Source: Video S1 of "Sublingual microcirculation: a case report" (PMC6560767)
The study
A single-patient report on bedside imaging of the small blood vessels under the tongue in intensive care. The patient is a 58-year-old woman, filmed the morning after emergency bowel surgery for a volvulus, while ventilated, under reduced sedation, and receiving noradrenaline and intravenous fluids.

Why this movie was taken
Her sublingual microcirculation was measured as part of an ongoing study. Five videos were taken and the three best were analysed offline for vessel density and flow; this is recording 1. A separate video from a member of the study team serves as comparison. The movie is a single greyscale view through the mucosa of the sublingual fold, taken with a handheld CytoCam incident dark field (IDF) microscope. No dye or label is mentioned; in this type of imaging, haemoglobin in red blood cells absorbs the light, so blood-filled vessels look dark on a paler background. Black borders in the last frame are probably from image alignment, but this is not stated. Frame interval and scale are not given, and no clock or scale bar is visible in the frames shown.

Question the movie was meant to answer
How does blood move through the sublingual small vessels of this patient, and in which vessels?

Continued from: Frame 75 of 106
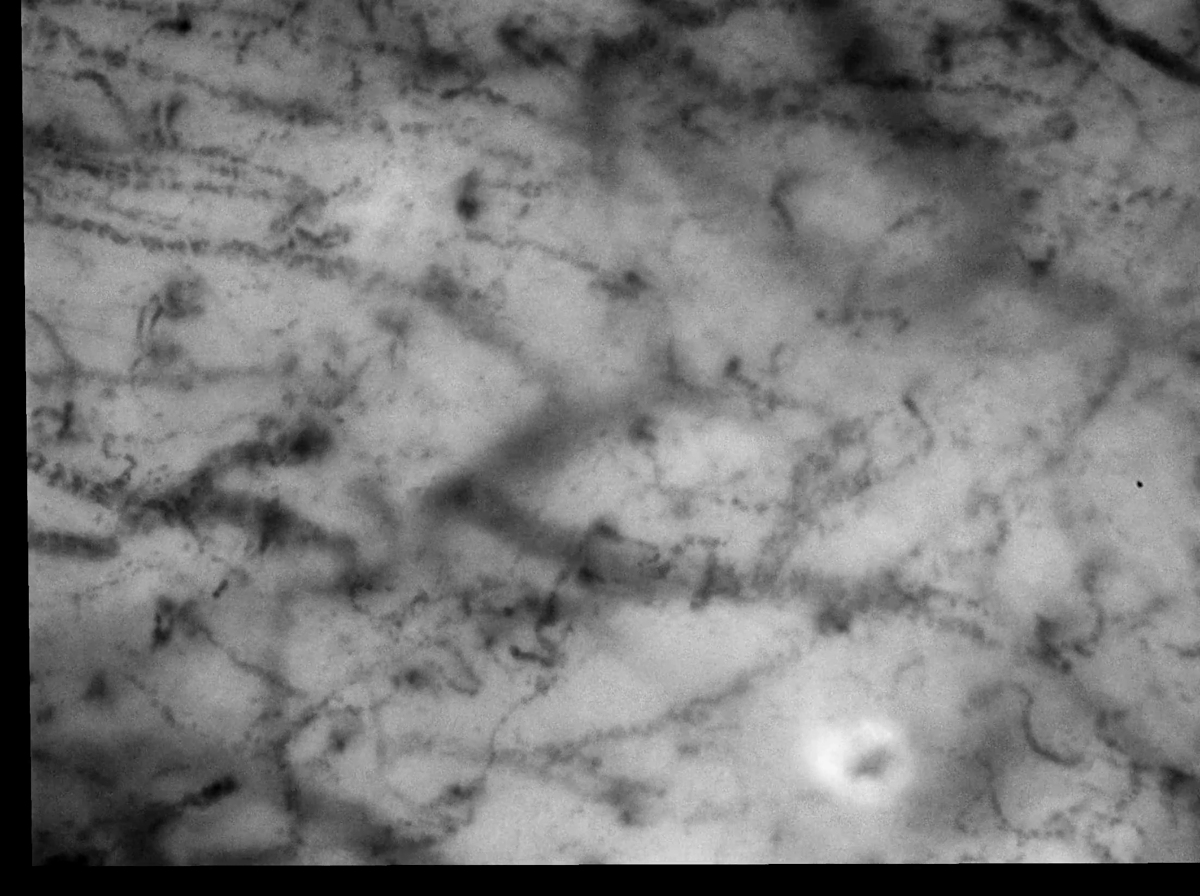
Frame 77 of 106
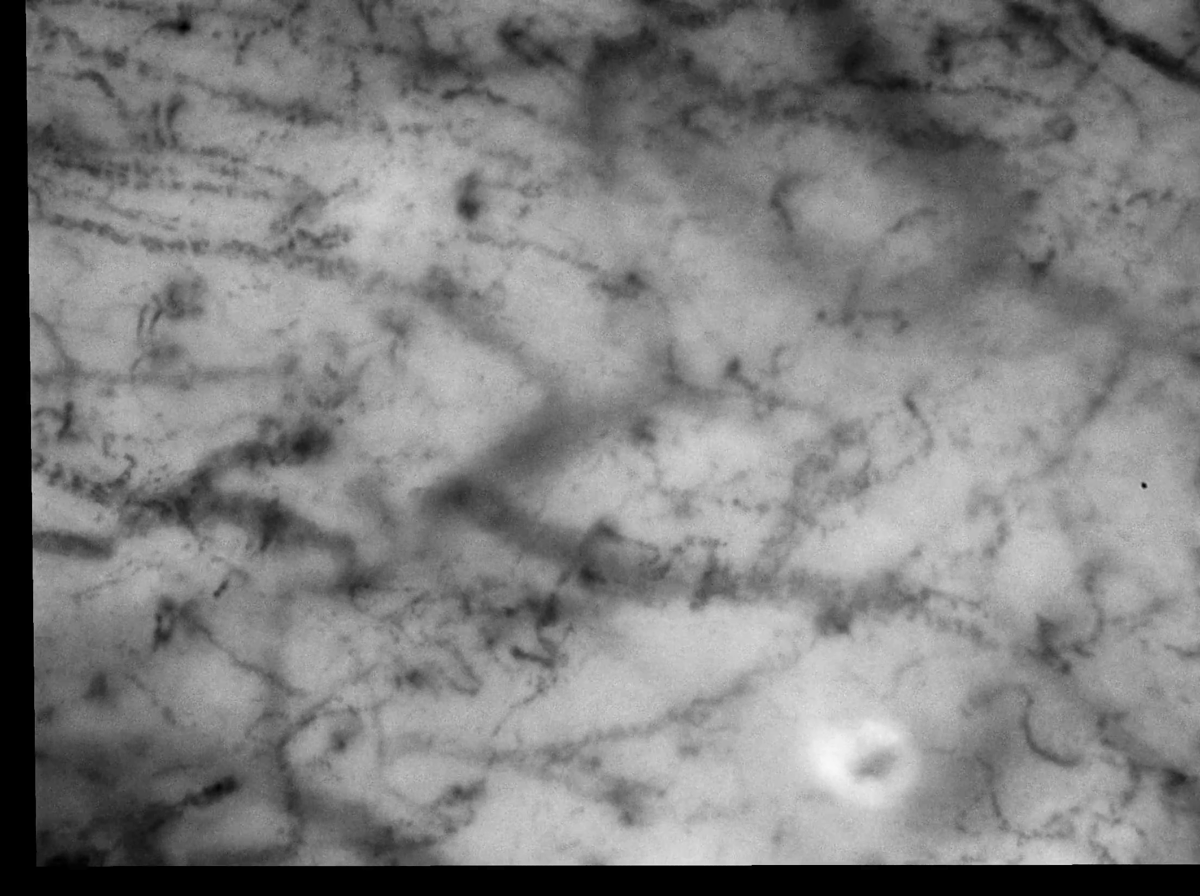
Red cells in the short, broad vessel beside the coarse-grained branch continue away from the fork, the blunt tail of their column moving on by about a third of a cell width per frame while the curls and tufts around it hold their places. Behind it, across the paler stretch, a looser patch of cells has come in from the fork. This is the same direction as throughout the recording, so it is ordinary flow in this vessel and not a brief reversal; the pale stretch is probably plasma with few cells.

The thin winding capillary below the trunk is again harder to trace at its lower end, because another paler run of cells and plasma is passing; the cells in it are still moving at about their usual step. The trunk's grain is almost still, or slips slightly back toward its crossing loop. The long beaded vessel keeps its breaks. Red-cell supply thus arrives in pulses in vessels that remain open.

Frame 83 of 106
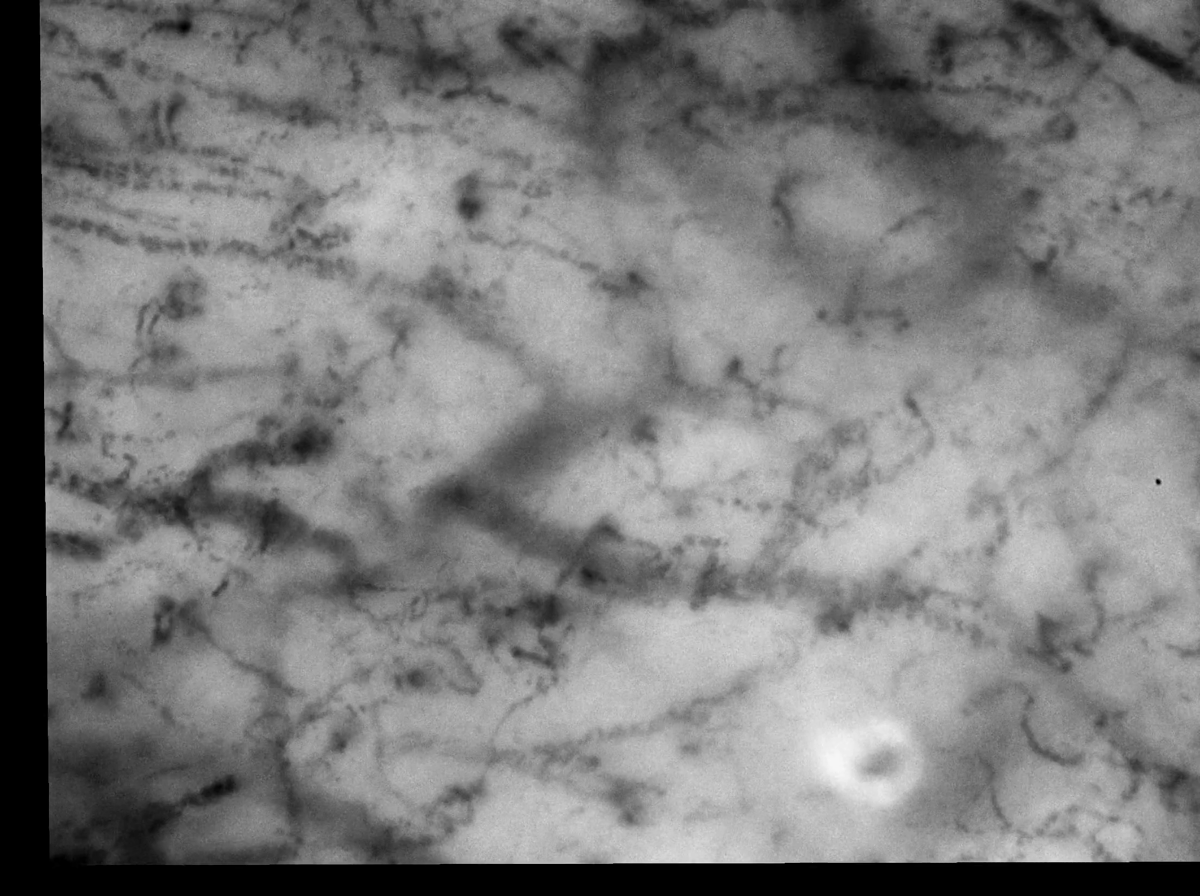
Red cells in the short, broad vessel beside the coarse-grained branch keep moving away from the fork. The blunt tail of their column draws farther off by roughly one to two cell widths, while the neighbouring curls and the paired-limb tuft hold their places. Behind the paler stretch, the looser patch of cells from the fork follows in the same direction, so a plasma-rich gap is travelling between two batches of cells. The column looks more mottled, perhaps from unevenly packed cells.

Other vessels move too. The coarse-grained branch creeps half a cell width the same way, and the looped, winding and polygonal capillaries stream as before. The trunk's grain has slipped slightly back toward its crossing loop as the mucosa shifts under the probe. In the blurred vessel beneath the two tufts, nearly stagnant at first, cells now creep toward the central trunk.

On the near side of the central trunk, a small branched capillary becomes easier to trace. Red cells may have entered it, but a local focus change would look the same. The long beaded vessel keeps its pattern, and nothing ties these changes to noradrenaline.

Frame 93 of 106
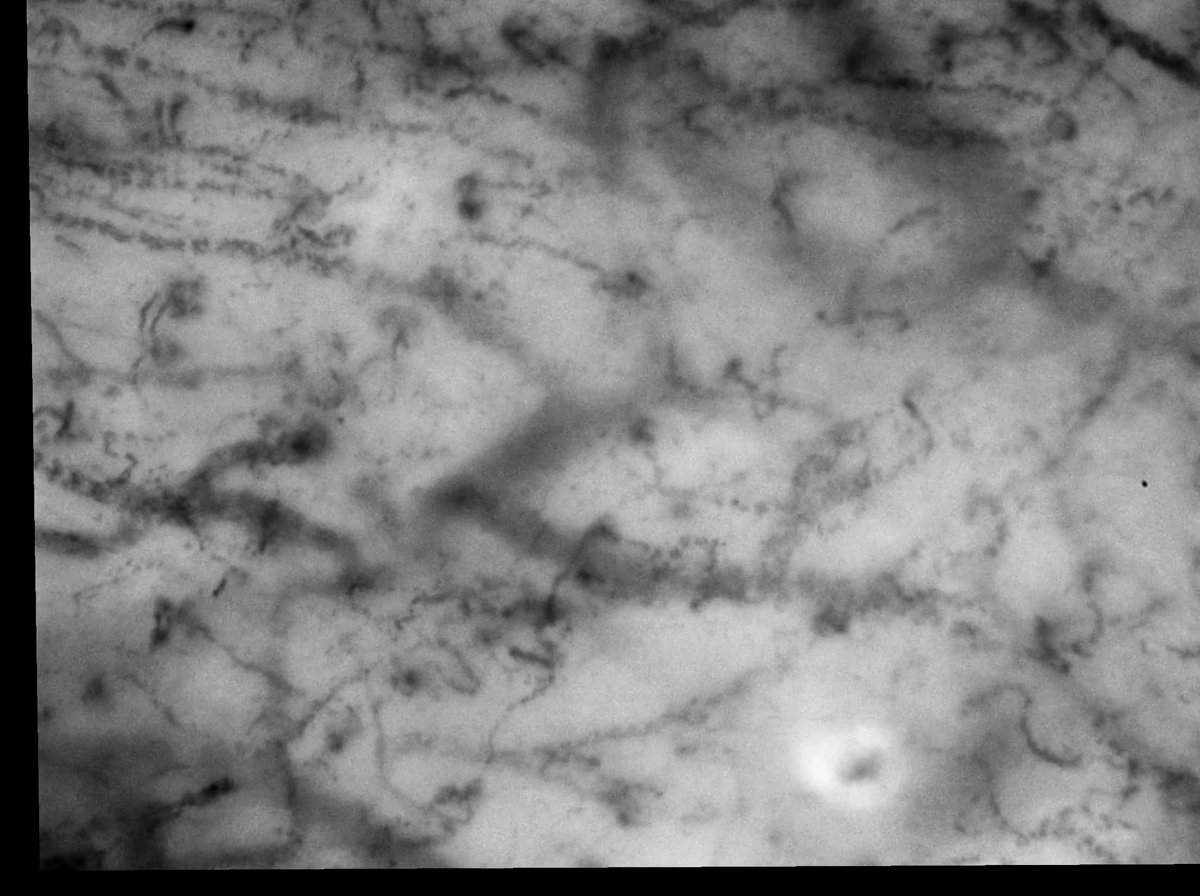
Red cells in the central trunk surge forward after a long pause. The grain beyond its crossing loop advances by about two cell widths over these ten frame steps, and the dense clump that had stood beside the dark bar moves on, so the bar fades while the hooked capillaries just below stay sharp. The mucosa slides back under the probe at the same time, as it did during the trunk's previous surge. That repeated match makes contact pressure a good candidate for driving the stop-and-go movement, though it does not prove it; large venules often become sluggish or reverse under probe pressure (PMC2556744).

In the short, broad vessel, the blunt tail of the column slows and stays nearly where it was, while the looser cells behind it continue to approach from the fork, narrowing the pale gap. The coarse-grained branch is again almost at rest.

The thin winding capillary is easier to trace as denser runs stream through it. The blurred vessel beneath the tufts keeps creeping. The long beaded vessel keeps its breaks, and nothing points to altered arteriolar tone.

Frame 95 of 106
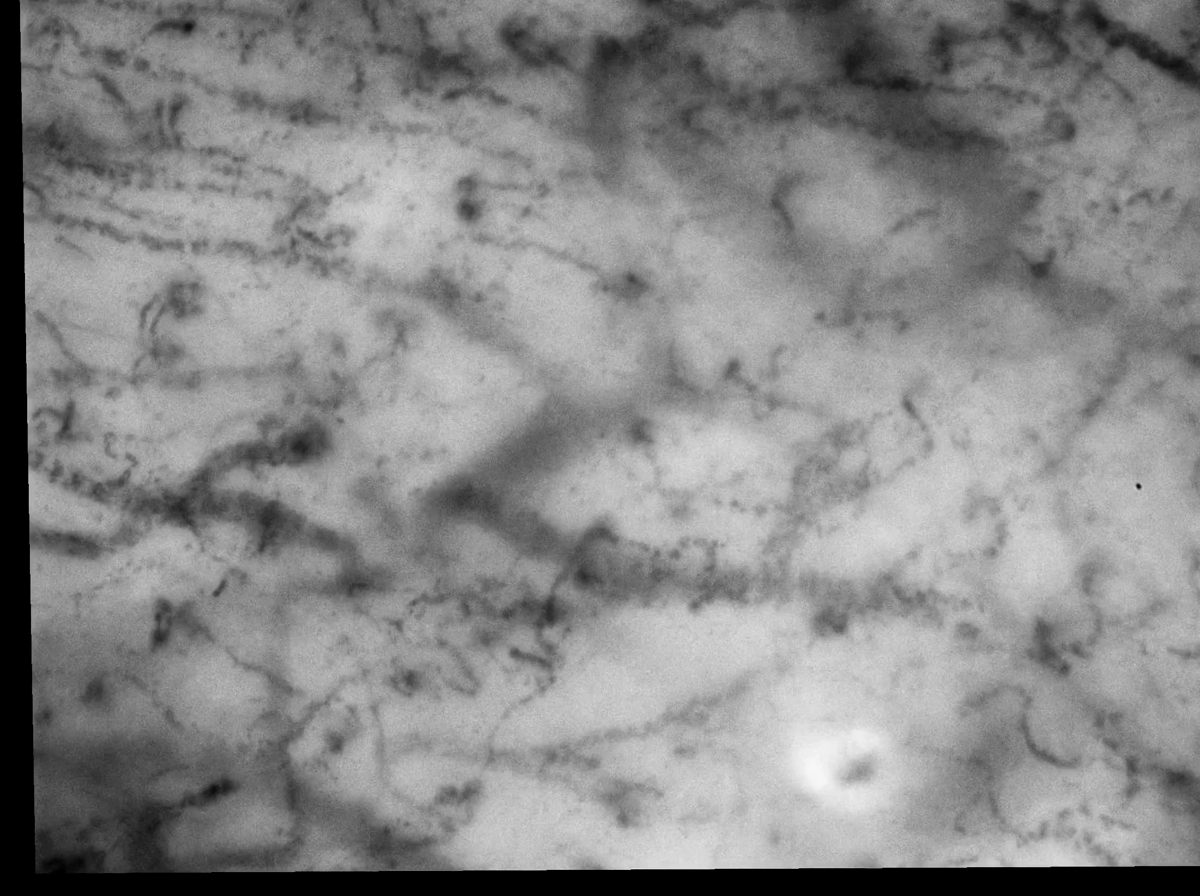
Red cells in the central trunk are still advancing beyond its crossing loop, by about half a cell width over these two frame steps, so its surge has not ended. In the short, broad vessel beside the coarse-grained branch, the blunt tail of the column keeps its distance from the paired-limb tuft, and the cells following it from the fork have slowed as well. The branch's clumps do not move.

The looped, winding and polygonal capillaries continue to stream, each by between half and one cell width per frame. The winding capillary stays traceable throughout because denser runs of cells are replacing one another along it. Flow in these capillaries therefore does not follow the stops and starts of the slower vessels, which suggests that their supply is intact and that the hesitation arises locally on the slow side of the network.

The long beaded vessel keeps its main breaks. Slightly lower contrast in the fork comes with brighter tissue around it, so it is not evidence of cell loss. Nothing indicates recruitment, closure or altered arteriolar tone.

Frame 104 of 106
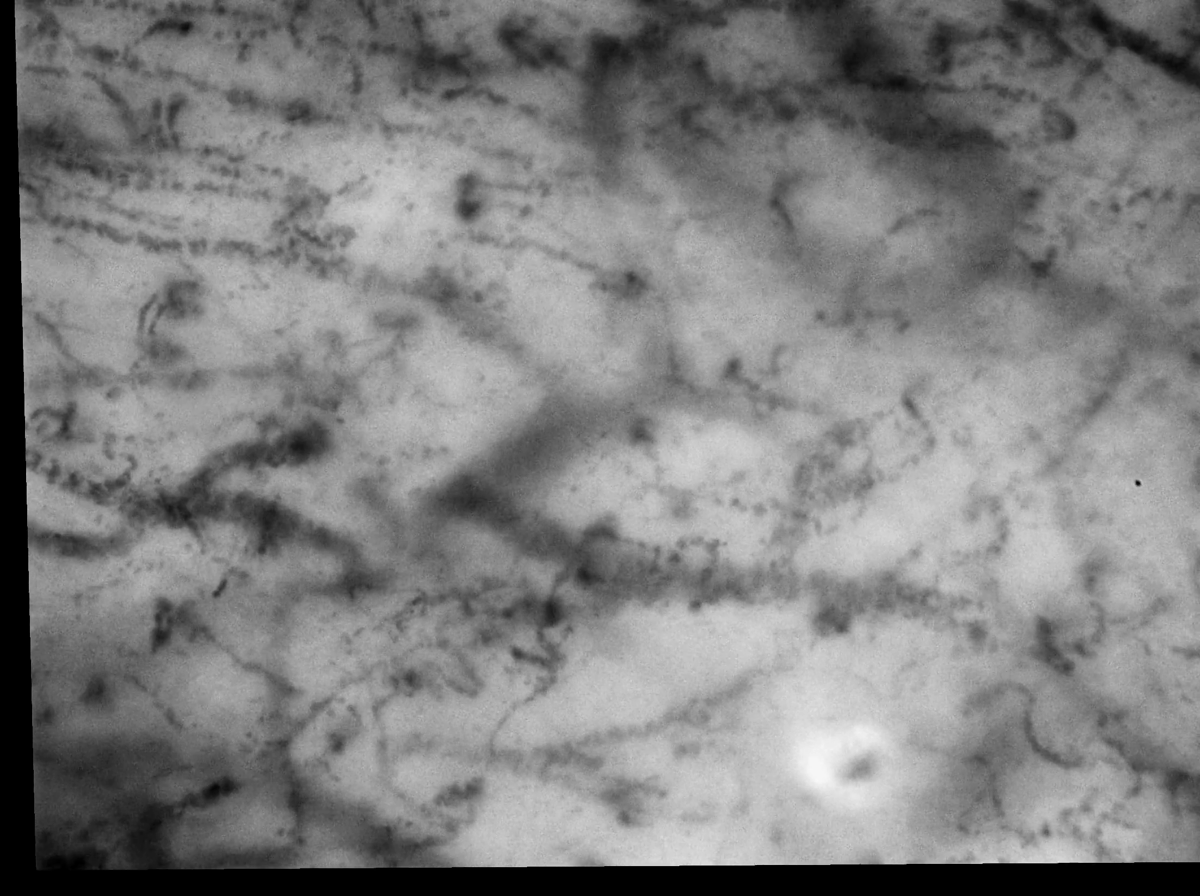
Red cells in the short, broad vessel beside the coarse-grained branch still move away from the fork. The column seems to regain a tapered tip toward the junction because the cells that entered behind the pale gap have caught up with its blunt tail and joined it. The column is being refilled from the fork, not drawn back toward it.

The central trunk keeps advancing, by more than a cell width beyond its crossing loop, and the blurred vessel beneath the tufts carries its cells toward the central trunk somewhat faster than before. The coarse-grained branch creeps away from the fork by about a third of a cell width. The fast capillaries keep streaming.

In the small branched capillary on the near side of the central trunk, the descending limb gradually fades and leaves a short, blurred remnant, while the hooked tuft nearby stays sharp. Red cells have probably left that limb with plasma behind them, though a local focus shift remains possible. The long beaded vessel keeps its breaks. Nothing suggests a general change in arteriolar tone.

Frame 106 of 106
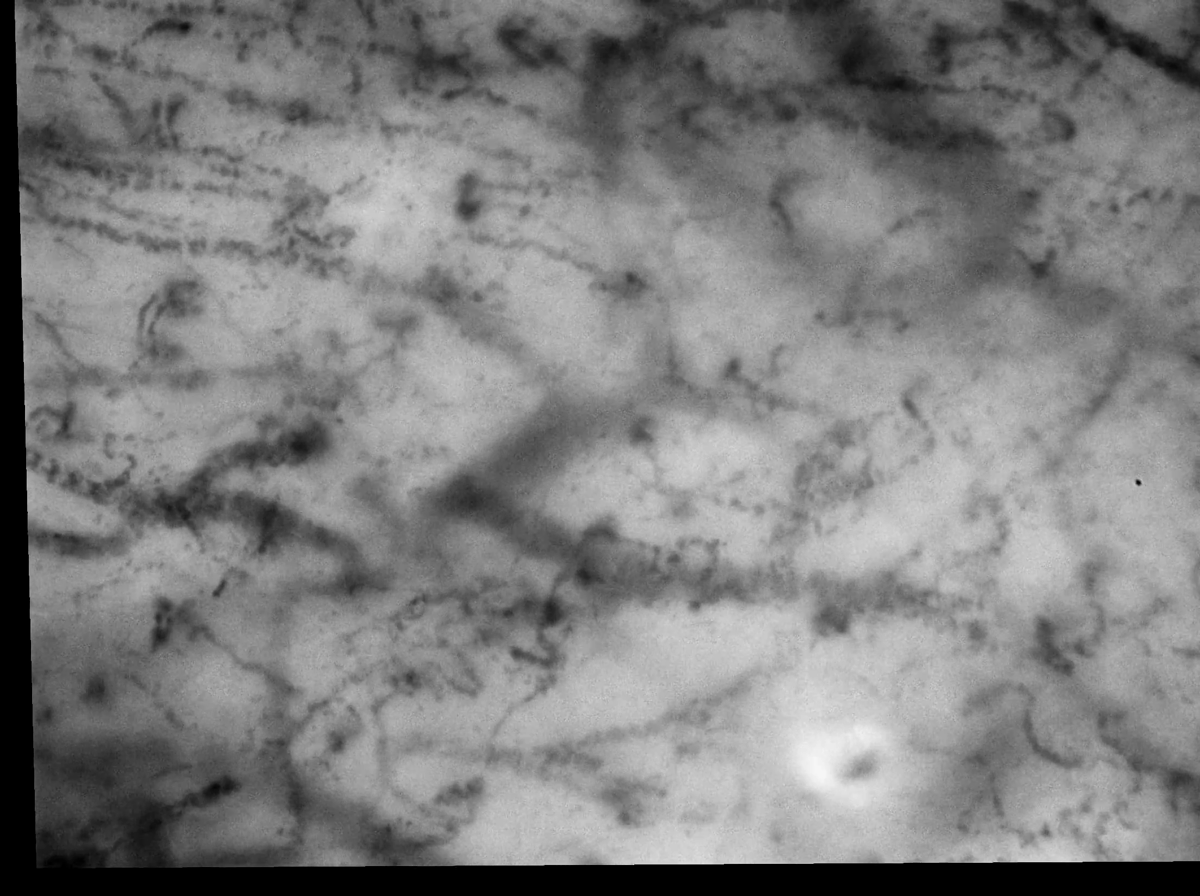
Red cells in the looped, winding and polygonal capillaries go on streaming over these last two frame steps, while most of the slow vessels show too little travel to measure. In the short, broad vessel beside the coarse-grained branch, the newly arrived cells stay joined to the column. The long beaded vessel keeps its breaks, the branch its clumps and the paired-limb tuft both its columns.

Across the recording the network remained filled, but red cells moved very unevenly. A few capillaries carried continuous flow, about half to one cell width per frame. The short, broad vessel carried cells steadily away from the fork, with plasma gaps between batches; the branch slid the same way, halted and crept; the trunk moved in surges with a slight backslip, in step with slipping under the probe; and the long beaded vessel scarcely moved. Such heterogeneity could leave tissue near the slow vessels short of oxygen. Low flow in this patient and pressure from the probe could both contribute, and neither can be separated here from noradrenaline.

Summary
Arterioles feed the sublingual mucosa, capillaries about one red cell wide exchange oxygen, and venules collect the blood. Haemoglobin gives the contrast, so red-cell columns are seen, not walls or plasma. Times are frame numbers because the interval is unknown; distances in cell widths assume the instrument's usual 1.55 mm field (PMC4512989).

From frame 1 to 106 the network stays filled, but flow is very uneven. A looped, a winding and a polygonal capillary stream continuously, by about half to one cell width per frame. Cells reach the small fork along its lower limb and leave by the short, broad vessel throughout. Clumps in the coarse-grained branch slide about five cell widths away from the fork, halt abruptly near 33, then creep. The central trunk surges around 40–42 and 88–104, rests between, and slips back slightly (59–83). The long beaded vessel hardly moves.

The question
The movie answers it in large part. Continuous flow occupies a few thin capillaries, including one that drains into a venule-like vessel below the fork; the hooked tuft is also perfused, with plasma gaps climbing its outer limb (18–32, 50–70). Sluggish one-way flow occupies the short, broad vessel, where the apparent withdrawal at 70–83 is a column's tail moving on ahead of a plasma gap, and the later tip is new cells arriving from the fork. Stop-and-go flow occupies the coarse-grained branch and the trunk. The long beaded vessel and the paired-limb tuft look nearly stagnant.

In the healthy comparison recording, cells visibly change from frame to frame across about ten times more of the vessel area, although its frame interval and focus may differ. Absolute speed, the direction in the deepest vessels and any noradrenaline effect are not established.

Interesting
1. The trunk's surges and backslip follow sliding of the mucosa under the probe (most clearly 40–42, 77–83 and 88–95). Alternating or reversed flow in large venules is a known sign of probe pressure (PMC2556744), so part of the slow flow may be caused by the measurement; low driving pressure in the patient could make the trunk easier to disturb. Confidence is high for the surges and moderate for the link. Repeating the recording at graded contact pressures, with ventilator and pulse traces, would test it.

2. Fast capillaries keep streaming while the branch beside them halts (33–50). This could be shunting through low-resistance paths, with aggregation raising resistance in the slow ones. Confidence is high that flow differs and low for the cause. Timed recordings with measured haematocrit and aggregation would help.

3. The scallops and small rings in the coarse-grained branch slid along it before halting (1–34), so they are probably packed or aggregated red cells, some perhaps around a white cell, and not fixed coils. Confidence is high that they moved and low for their content. Faster recording, or a leukocyte label in an animal model, would distinguish these.

